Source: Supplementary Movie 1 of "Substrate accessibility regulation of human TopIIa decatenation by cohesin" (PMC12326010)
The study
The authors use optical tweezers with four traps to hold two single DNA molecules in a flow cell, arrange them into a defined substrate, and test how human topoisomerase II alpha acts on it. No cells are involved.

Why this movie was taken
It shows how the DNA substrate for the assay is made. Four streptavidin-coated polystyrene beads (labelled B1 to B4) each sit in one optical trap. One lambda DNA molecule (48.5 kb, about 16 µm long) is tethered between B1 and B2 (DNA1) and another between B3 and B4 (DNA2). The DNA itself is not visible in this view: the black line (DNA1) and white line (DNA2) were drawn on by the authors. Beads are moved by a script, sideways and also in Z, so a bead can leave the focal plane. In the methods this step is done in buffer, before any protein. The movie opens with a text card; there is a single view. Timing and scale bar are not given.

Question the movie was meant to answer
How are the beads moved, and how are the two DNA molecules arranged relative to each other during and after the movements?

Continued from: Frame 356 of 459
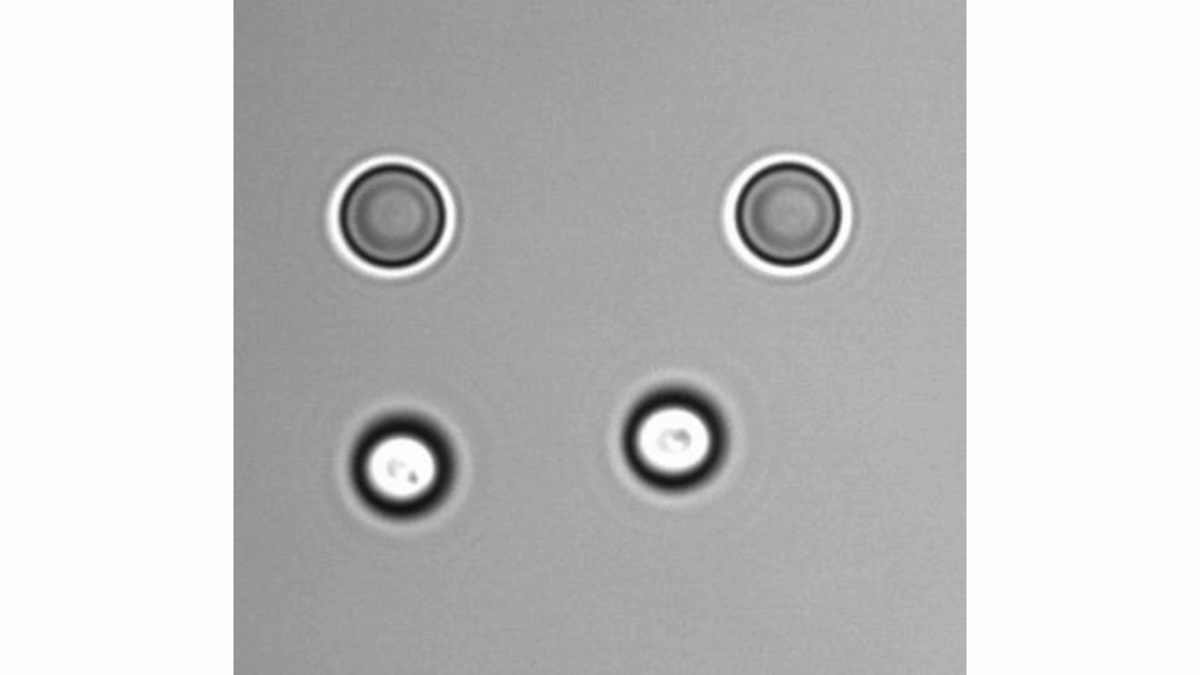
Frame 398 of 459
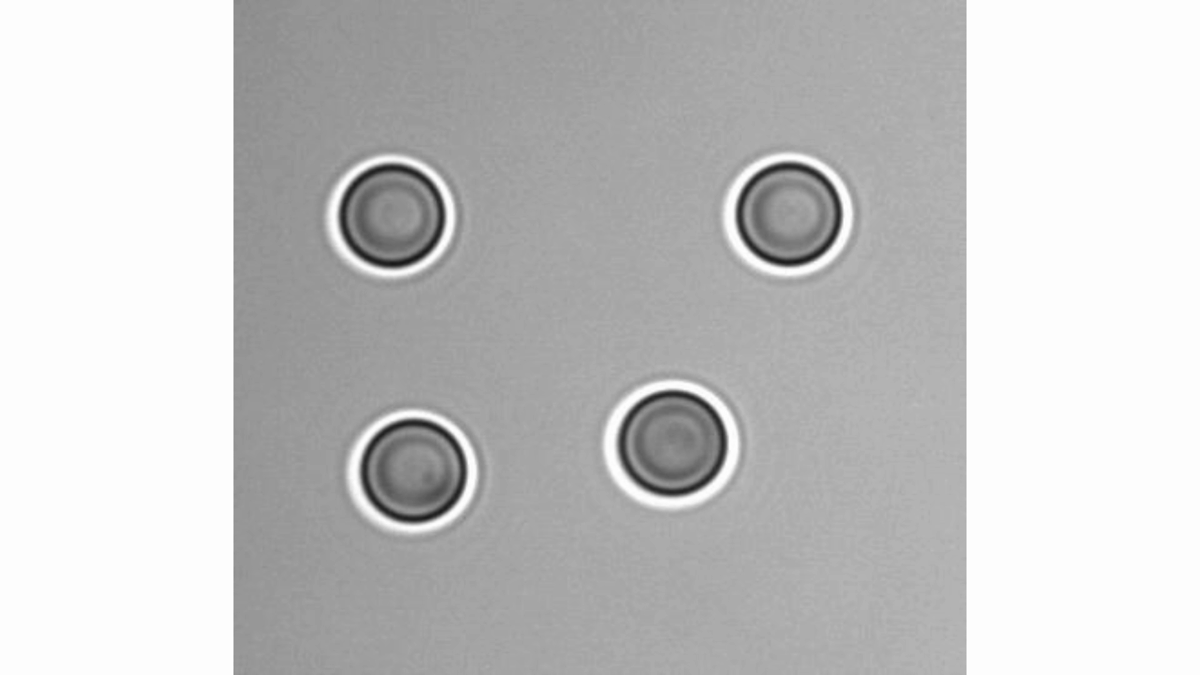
DNA2's two ends are being brought back down to about DNA1's height, leaving its single turn around DNA1 in place. B3 and B4 lose their bright centres and thick dark rings, most quickly in the middle of the interval, then settle into sharp rings close to those of B1 and B2. B3 runs slightly ahead and ends with a broader outer ring, just as it looked at the start, so it probably keeps a small constant height offset and both beads are back at their starting heights.

Neither bead recrosses the B1–B2 line, so this descent cannot undo the wrap. It removes the vertical part of DNA2's path, and the B3–B4 gap shortens by about 5%. Tension eases but does not vanish: B1 and B2 drift apart again by roughly a quarter of the distance they had been drawn together, and remain closer than in the unlinked state. B4's slide toward B3 again follows the tilt of its trap and brings it back almost exactly to its starting place, with a small offset toward DNA1. With all four ends nearly level and the turn still under load, the braid can probably be viewed and its forces measured in one plane.

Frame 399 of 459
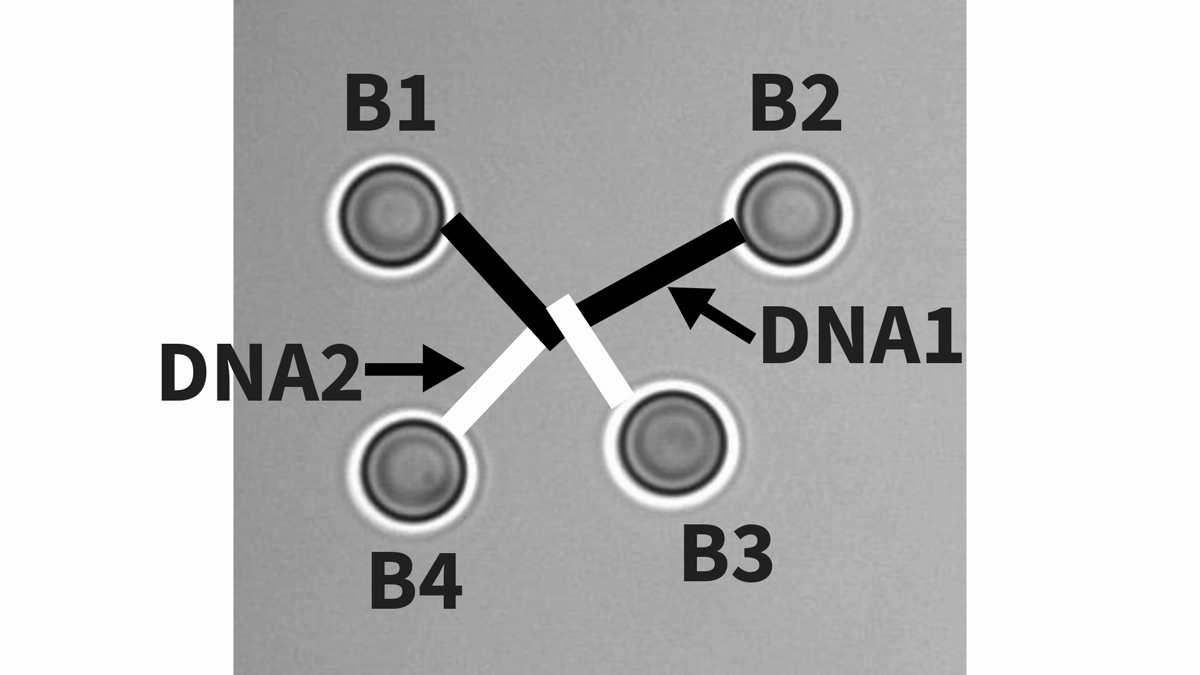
The braid has not visibly changed: all four beads keep their positions and ring patterns, so DNA2 is still wrapped once around DNA1 with its ends near DNA1's height. What is new is the authors' drawing of the two paths, which agrees with the one inferred from the bead movements. DNA2 runs from B4 under DNA1, hooks around it, and returns over it to B3. These two opposite crossings are what hold the duplexes together; if DNA2 lay over or under DNA1 at both, the ends could simply be drawn apart.

DNA1 is also drawn as a V pulled toward the near side, matching the suggested bowing. The drawing is the authors' interpretation, not an image of the DNA, so its angles and lengths cannot be used to judge tension or the exact contact point. In the assay, topoisomerase II alpha could presumably remove this turn by passing one duplex through the other at the contact.

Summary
Two lambda DNAs, each held at its ends by trapped beads, are linked purely by the route their beads take. Intact duplexes cannot pass through each other, so the wrap is kept. No clock or scale is given, so times are frame numbers; the scene is a held still up to frame 118 and from 399 on.

At frame 58 DNA1 (B1–B2) and the slacker DNA2 (B3–B4) lie side by side, unlinked. By frame 158 B3 has moved toward DNA1, and both DNA2 beads have been lowered. B3 then passes beneath DNA1 to the far side in regular steps (frames 176–226), while B4 is the near-side anchor. DNA2 becomes taut at the end of this move: B4 is drawn toward B3 by 3–4% of a bead diameter. Both beads are raised above DNA1 (frames 230–302), hooking DNA2 beneath it. B3 returns above DNA1 (from frame 306), and B4 recoils as DNA2 slackens. DNA1 is briefly caught and released as B3 passes (frames 326–336). B3 then steps farther away (to frame 356), and B1 and B2 are pulled together by about 1% of their spacing. By frame 398 all beads are near one height and part of that pull remains. The frame 399 drawing shows DNA2 hooked around DNA1.

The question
B3 makes the loop: toward DNA1, down, under, up, and back over. B4 shares the Z moves but stays on the near side, and its larger sideways drifts follow its height, probably because its trap axis is tilted. B1 and B2 hold DNA1 and move only when DNA1 is pulled. The DNAs go from separate (58), to one underpass (228), to a hook (280–302), to one full turn with two opposite crossings (348 onward; drawn at 399).

The movie answers the bead part clearly. The DNA was never imaged, so its path is inferred from bead routes and the authors' lines, but small bead shifts support it. The inward pull on B1 and B2 as B3 retreats is what a linked pair should give and an unlinked pair should not. In the companion Movie 2, where DNA is stained, DNAs that cross in an X are later seen as two separate lines in the presence of topoisomerase II alpha, as expected if such a link is removed. Blur shows height changes, but their direction comes from the labels and their size is unknown. Forces cannot be given without trap stiffness.

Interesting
1. The braid has a handedness. The crossings drawn at frame 399 make a right-handed turn, if the view is not mirrored and drawn "over" means nearer the viewer. Human topoisomerase II alpha relaxes positive supercoils, whose crossovers are left-handed, about 10-fold faster than negative ones, whose crossovers are right-handed; its preference reverses when it catenates DNA (PMC10342825). Whether a single wide-angle turn is sensed at all is a guess. Test: reverse the order of under and over, then compare unlinking rates.

2. The turn carries load. B1 and B2 move inward in step with B3's retreat (frames 342–356) and only partly relax by frame 398. The direction is well supported; the force is unknown. Tension could press the duplexes together or hinder the enzyme's bending of the cut duplex. Test: record trap forces while varying B3's distance and measure unlinking time.

3. B3 seems to snag DNA1 on its way back. At frames 326–335 B1 and B2 are pulled in almost as far as in the final braid, then spring back at frame 336 as B3 turns over. Contact with the bead, or with DNA2 at its attachment, is the likeliest cause but is unseen. Such an event could nick or detach a DNA. Test: repeat with a larger lift and look for the pull on B1 and B2.

4. The contact may slide along both DNAs, since only topology fixes it. The enzyme might then meet changing sequences. This is plausible but unseen. Test: image stained DNA and track the crossing, with and without enzyme lacking ATP.

